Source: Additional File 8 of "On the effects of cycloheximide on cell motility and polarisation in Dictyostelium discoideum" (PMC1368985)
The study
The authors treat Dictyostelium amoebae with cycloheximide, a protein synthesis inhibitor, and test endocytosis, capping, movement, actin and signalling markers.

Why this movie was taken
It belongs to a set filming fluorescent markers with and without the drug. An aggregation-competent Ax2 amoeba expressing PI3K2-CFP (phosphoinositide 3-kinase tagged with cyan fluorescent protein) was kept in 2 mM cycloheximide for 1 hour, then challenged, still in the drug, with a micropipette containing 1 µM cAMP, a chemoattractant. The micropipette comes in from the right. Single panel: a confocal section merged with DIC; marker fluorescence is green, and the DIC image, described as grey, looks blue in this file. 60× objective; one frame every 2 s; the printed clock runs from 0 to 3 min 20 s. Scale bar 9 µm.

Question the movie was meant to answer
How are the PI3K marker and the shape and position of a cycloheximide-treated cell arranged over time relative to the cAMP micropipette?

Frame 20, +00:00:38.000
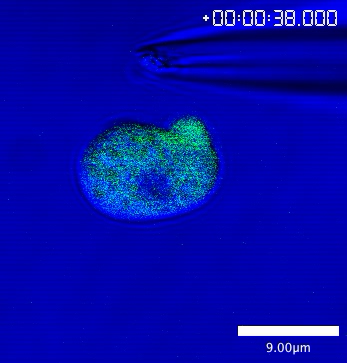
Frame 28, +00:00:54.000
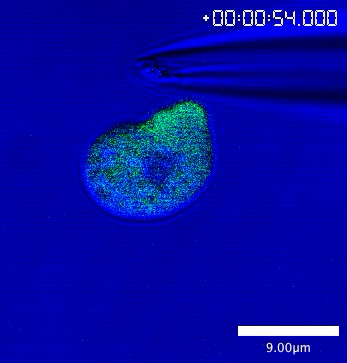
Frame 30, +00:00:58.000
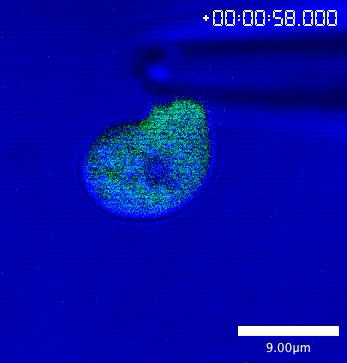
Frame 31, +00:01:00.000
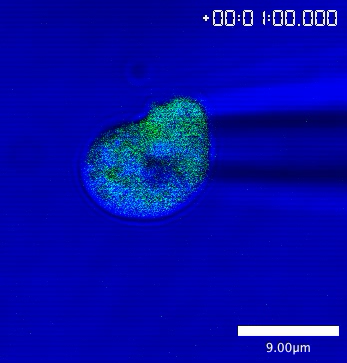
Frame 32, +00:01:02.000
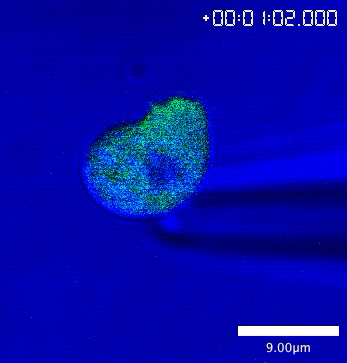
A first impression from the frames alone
Fronts repeatedly form to one side of the pipette tip, always the same side, which is also the side of the cell's original front. Seen: in the first turn the pseudopod grows near the original front although the tip stands closer to the rear shoulder. In the first reversal the crescent starts offset from the tip. In the second the tip stands over the original-rear half, yet the front and its second lobe rise toward the original-front half. In the third the crescent faces the tip and then thickens toward that same half. The original rear cortex never becomes a front. Inference: either the cell keeps a slow anterior-posterior memory beneath its fast reversible polarity, or the real cAMP maximum is not at the visible tip. The shaft always enters from that same side, so the two explanations are confounded here. A lasting bias would matter because the visible PI3K front is reversed three times without erasing it.

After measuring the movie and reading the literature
Off-centre cell fronts partly follow the previous front
In one drug-treated amoeba, four new fronts first formed to the same side of the attractant needle; in sister movies the large offsets pointed toward the cell's last front, while small offsets mostly lay on the needle-shaft side, and a permanent body axis was never properly tested.

First, what cannot be settled. The needle was never held at this cell's original rear, never entered from another side, and the gradient was not mapped. So the reader's two explanations, lasting memory or a displaced source, cannot be fully separated for this cell.

The observation itself is sound. In 4 of 4 episodes the first PI3K crescent lies right of the tip: 64, 54, 20 and 19 degrees, or 67, 54, 15 and 14 after removing the static rim pattern, robust in sign to simulated tip error. In the first turn the active edge is 9 um from the needle though other cortex is 5.8 um away. With the needle still, the offset shrinks in 3 of 4 episodes and persists in the last.

I measured 19 episodes in five cells, one per movie. A rule that the front leans toward the previous front fits 14 of 19; a rule that it leans toward the shaft fits 15 of 19. Overall, therefore, my preferred reading does not win. It does better for offsets of 30 degrees or more (7 of 7 against 5 of 7) and when the previous front was under 140 degrees away (10 of 11 against 7 of 11), but I chose these cuts after seeing the data. Only two large episodes truly separate the rules. In S6 (drug) the patch formed 74 degrees LEFT of the tip, and in S7 (no drug) 56 degrees left; each sat near the latest front and then moved toward the tip. These two show that the shaft side alone cannot account for large offsets. S6 also put a front on the side opposite its first front when the tip was there, but that is another cell.

I conclude that the large offsets most likely reflect short-lived polarity of the recent front, about 60%. The cause is inferred; nothing here tests a mechanism. Small rightward offsets (10 of 12 of those under 30 degrees), including main reversals 2 and 3, go against my rule or beyond it. They occur in treated and untreated cells, so needle geometry or tip reading is a fair candidate. A lasting axis in this cell rests on two small, confounded offsets: 6-8%.

The paper pictures the offset (Fig. 3D, 42 and 84 s) without comment; its supplement concerns fluid uptake. PMC2729408, which I opened, already states that current fronts dominate in polarised cells while plastic cells reverse. What remains new is only that such lag is visible with cycloheximide, in three cells. Interest is low.

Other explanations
1. Gradient or tip-reading asymmetry on the shaft side. FOR: 15 of 19 episodes rightward, 10 of 12 of the small ones, in treated and untreated cells; this is at least as good a count as my own rule. AGAINST as a sole cause: 74 deg (S6) and 56 deg (S7) to the left with the same shaft side; offsets decay under a still needle in 3 of 4 main episodes; several S6 fronts lie within 1-3 deg of the tip. Likelihood: small offsets about 45%; main cause of large ones about 15%.
2. Lasting front-rear axis in this cell. FOR: 4 of 4 rightward in main; reversals 2 and 3 (15 and 14 deg after baseline) are not explained by the previous front. AGAINST: decay, the rear never tested; S6, a different treated cell, formed a front opposite its first one when the tip was there, and its next offset followed that new front. About 8%.
3. Chance: 4 of 4 in one cell gives two-sided p = 0.125 by sign test, without independence. Plausible for the two small main offsets, not for the sizes 54 and 64.
4. Static rim pattern (vesicle-rich dark left side): tested, removes about 5 deg of main reversals 2 and 3 and flips one S9 sign (7 right to 4 left), but not the large offsets.

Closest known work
Nearest opened: PMC2729408 (its discussion). Cells with plastic polarity reverse when stimulated at the rear; cells starved 5-7 h extend pseudopods nearly only at the current front and make U-turns. Same: current front governs where the response starts. Differs: shallow gradient and pseudopods, no cycloheximide, no marker angle to a moved needle.
PMC3096608 (opened in part): next pseudopod is biased only about 15 deg toward attractant relative to its parent. Differs likewise.
PMC2668753, PMC2920832: not opened, abstracts only: ordered splitting and de novo pseudopods.
Left as new: only that the same kind of lag is visible in cycloheximide-treated cells (3 treated cells measured: main, S6, S4), a minor extension.

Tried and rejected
Automatic tip detection: caught the diffraction halo. Hand-entered previous-front angles replaced by measured ones; this moved S9 last from disagree to agree (through a sign flip of a 4-7 deg offset) and S7 first from agree to disagree in right-side terms only. A previous-front rule for all episodes: rejected, 14 of 19 against 15 of 19 for the plain right rule. My earlier statement that the lasting-memory reading is unsupported is narrowed to 'cannot tell' because the rear was never challenged. S2 not quantified; S3, S5 not opened. Memory-paper searches found nothing closer.

